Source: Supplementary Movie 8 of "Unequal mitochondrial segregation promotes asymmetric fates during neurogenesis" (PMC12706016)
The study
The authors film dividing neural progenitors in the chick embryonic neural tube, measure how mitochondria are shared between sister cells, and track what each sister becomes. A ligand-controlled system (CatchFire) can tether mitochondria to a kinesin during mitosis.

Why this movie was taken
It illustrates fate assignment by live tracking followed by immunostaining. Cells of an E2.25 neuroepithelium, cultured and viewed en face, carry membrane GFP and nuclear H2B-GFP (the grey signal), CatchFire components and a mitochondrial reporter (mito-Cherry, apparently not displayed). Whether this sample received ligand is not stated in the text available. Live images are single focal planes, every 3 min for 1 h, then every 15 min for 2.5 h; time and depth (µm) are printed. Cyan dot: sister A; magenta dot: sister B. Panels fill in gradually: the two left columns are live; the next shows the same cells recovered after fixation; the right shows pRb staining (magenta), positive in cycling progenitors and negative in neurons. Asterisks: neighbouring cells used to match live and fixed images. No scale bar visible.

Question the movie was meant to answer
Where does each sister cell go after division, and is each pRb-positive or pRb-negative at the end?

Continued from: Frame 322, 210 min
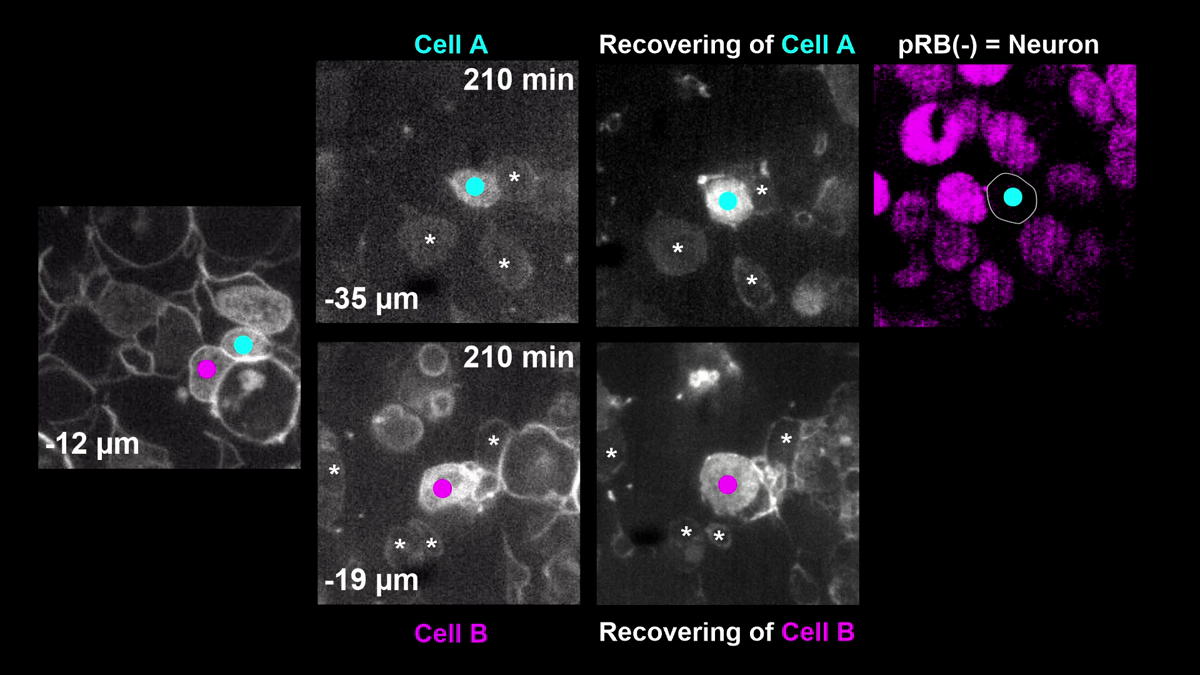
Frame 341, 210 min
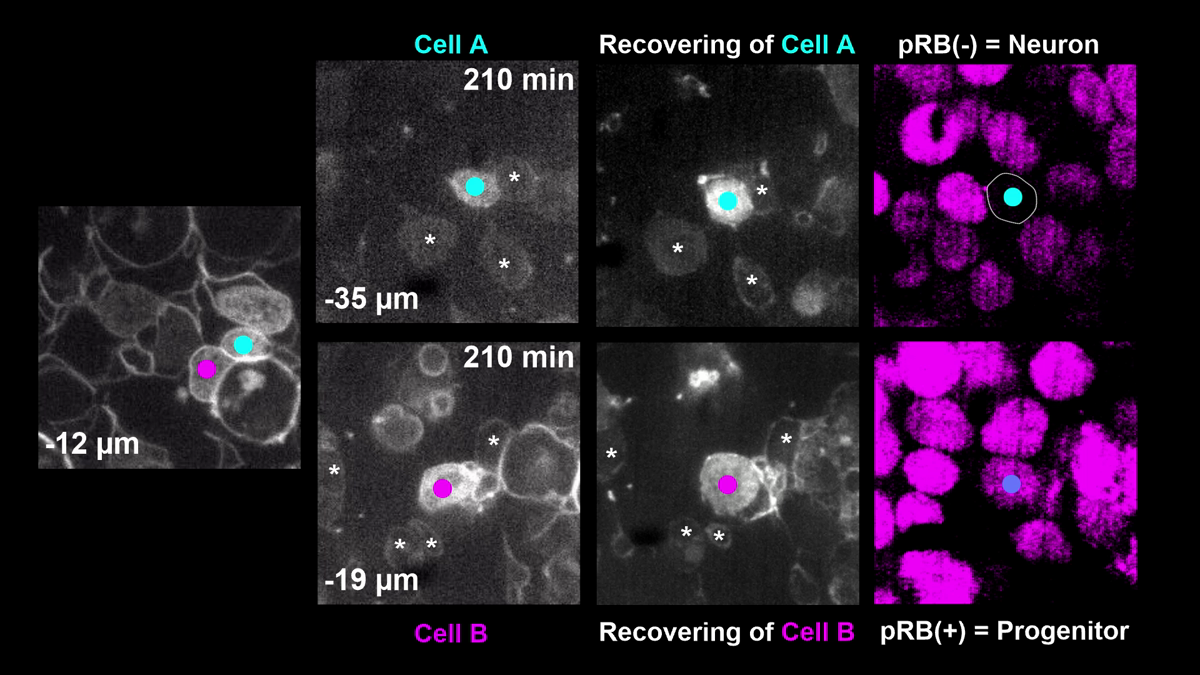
Sister B has phosphorylated Rb, so it is assigned as a cycling progenitor, and with A pRb-negative this division is read as asymmetric: one neuron, one progenitor. B's nucleus carries a speckled pRb signal, clearly above the dark spaces around it but weaker than in most neighbours. B has probably only recently engaged its cyclin-dependent kinases, in late G1 or near S-phase entry, though the plane or staining could also lower its signal. Advance through the cycle would fit its fuller nucleus after fixation.

Because the sisters are the same age, B's result strengthens A's call: enough time has passed for one of them to phosphorylate Rb. A slower G1 in A remains possible without a neuronal marker.

In this pair the future neuron's nucleus moved deeper while the progenitor's stayed shallow, but one pair cannot establish a rule. With mitochondria not displayed, their inheritance cannot be linked to these fates here.

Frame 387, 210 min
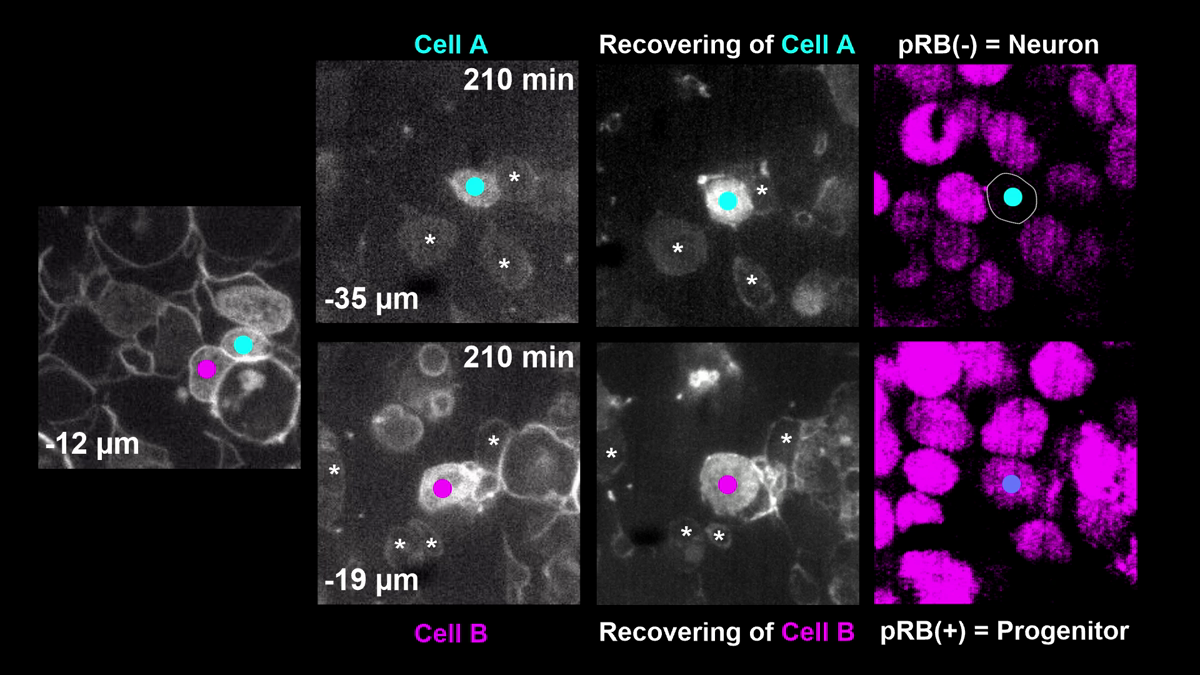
Neither sister changes here: the live and fixed views and the pRb readout are all held at their end state, so this stillness is not a biological pause. The outcome stands as one pRb-negative sister, A, assigned as a neuron, and one pRb-positive sister, B, assigned as a progenitor.

Comparing the two stained fields adds one caution. Nuclei around A generally carry weaker pRb signal than those around B. A lies deeper, where antibody and light may penetrate less well, but each field may simply be displayed differently: in the study's companion movie of two pRb-positive sisters, the deeper field is the brighter one. True cell-cycle differences could also contribute. A level as low as B's might therefore be harder to detect in A. Even so, faintly stained neighbours remain visible around A while A itself shows none, which still favours a real difference between the sisters in Rb phosphorylation.

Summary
A neural progenitor divides near the apical surface, and its two daughters then differ in nuclear position and in Rb phosphorylation. At 0 min, H2B-GFP marks two condensed chromatin masses in rounded sisters, consistent with telophase. By 9 to 15 min their chromatin has decondensed and the cells have lost their mitotic roundness. At 42 to 45 min both lie at −12 µm, squeezed beside a neighbour that rounds up and condenses its chromosomes. They then descend together, still touching in shared planes at −15 to −18 µm through 105 min.

Their nuclei separate between 105 and 120 min. A reaches −24 µm by 120 min, −34 µm by 195 min and −35 µm by 210 min, whereas B reads −16 to −19 µm through 165 min, dips to −23 µm at 195 min and ends at −19 µm. Taking more negative as more basal, A travels much farther, probably through crowding and cytoskeletal forces that are not visible here.

After fixation, A lacks detectable pRb and B has it. In cycling cells, kinases phosphorylate Rb and release E2F, so B has probably committed to another cycle and A has not.

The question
Sister A goes deep and is pRb-negative, so it is assigned as a neuron; sister B stays shallow and is pRb-positive, so it is assigned as a progenitor. The movie answers the positions and pRb states clearly. The 0 and 45 min frames establish the sisters, the 210 min frames show −35 and −19 µm, and the final frame pairs each recovered cell with its pRb result.

Fate itself is answered more indirectly. B's signal is weak but distinct, while A's nucleus is empty beside positive neighbours. A delayed G1 in A is not excluded, because no neuronal marker or fixation time is shown; in cultured cells, daughters born with low CDK activity have low phospho-Rb yet still respond to mitogens (PMC7880687). Mitochondrial inheritance and ligand effects cannot be judged.

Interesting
1. The sisters' nuclei share a depth to 105 min and then part abruptly, 8 µm apart by 120 min and 16 µm by 210 min. Shared tissue drift cannot create that gap. Neural progenitors are known to translocate their nuclei basally as they commit to differentiation (PMC5945229), but depth does not read out fate here: in the study's companion movies, two pRb-positive sisters end at −27 and −31 µm, and one pRb-negative sister remains at −13 µm while the other reaches −28 µm. Confidence is high for the depth difference in this pair, very low for depth predicting fate. Measuring both nuclei in full stacks across many pairs would test whether timing of separation, rather than final depth, relates to fate.

2. B carries less pRb than most neighbours and looks fuller than A after fixation. B may have only just begun phosphorylating Rb and growing toward S phase. Both pRb-positive sisters in the companion movie are also weaker than many of their neighbours, as expected if recently divided cells are early in rephosphorylation. Confidence is moderate for the weaker signal, low for the timing, since plane and staining matter. A live CDK sensor or EdU pulse, with nuclear volumes and total Rb, would test it.

3. A neighbour's mitotic rounding coincides with flattening of A and narrowing of B. It could influence which nucleus moves basally, but the sisters stay level for another hour after the squeeze, which weakens a direct effect. Confidence is moderate for the squeezing, very low for any effect on movement. Softening or ablating rounded neighbours while tracking sisters would test it.

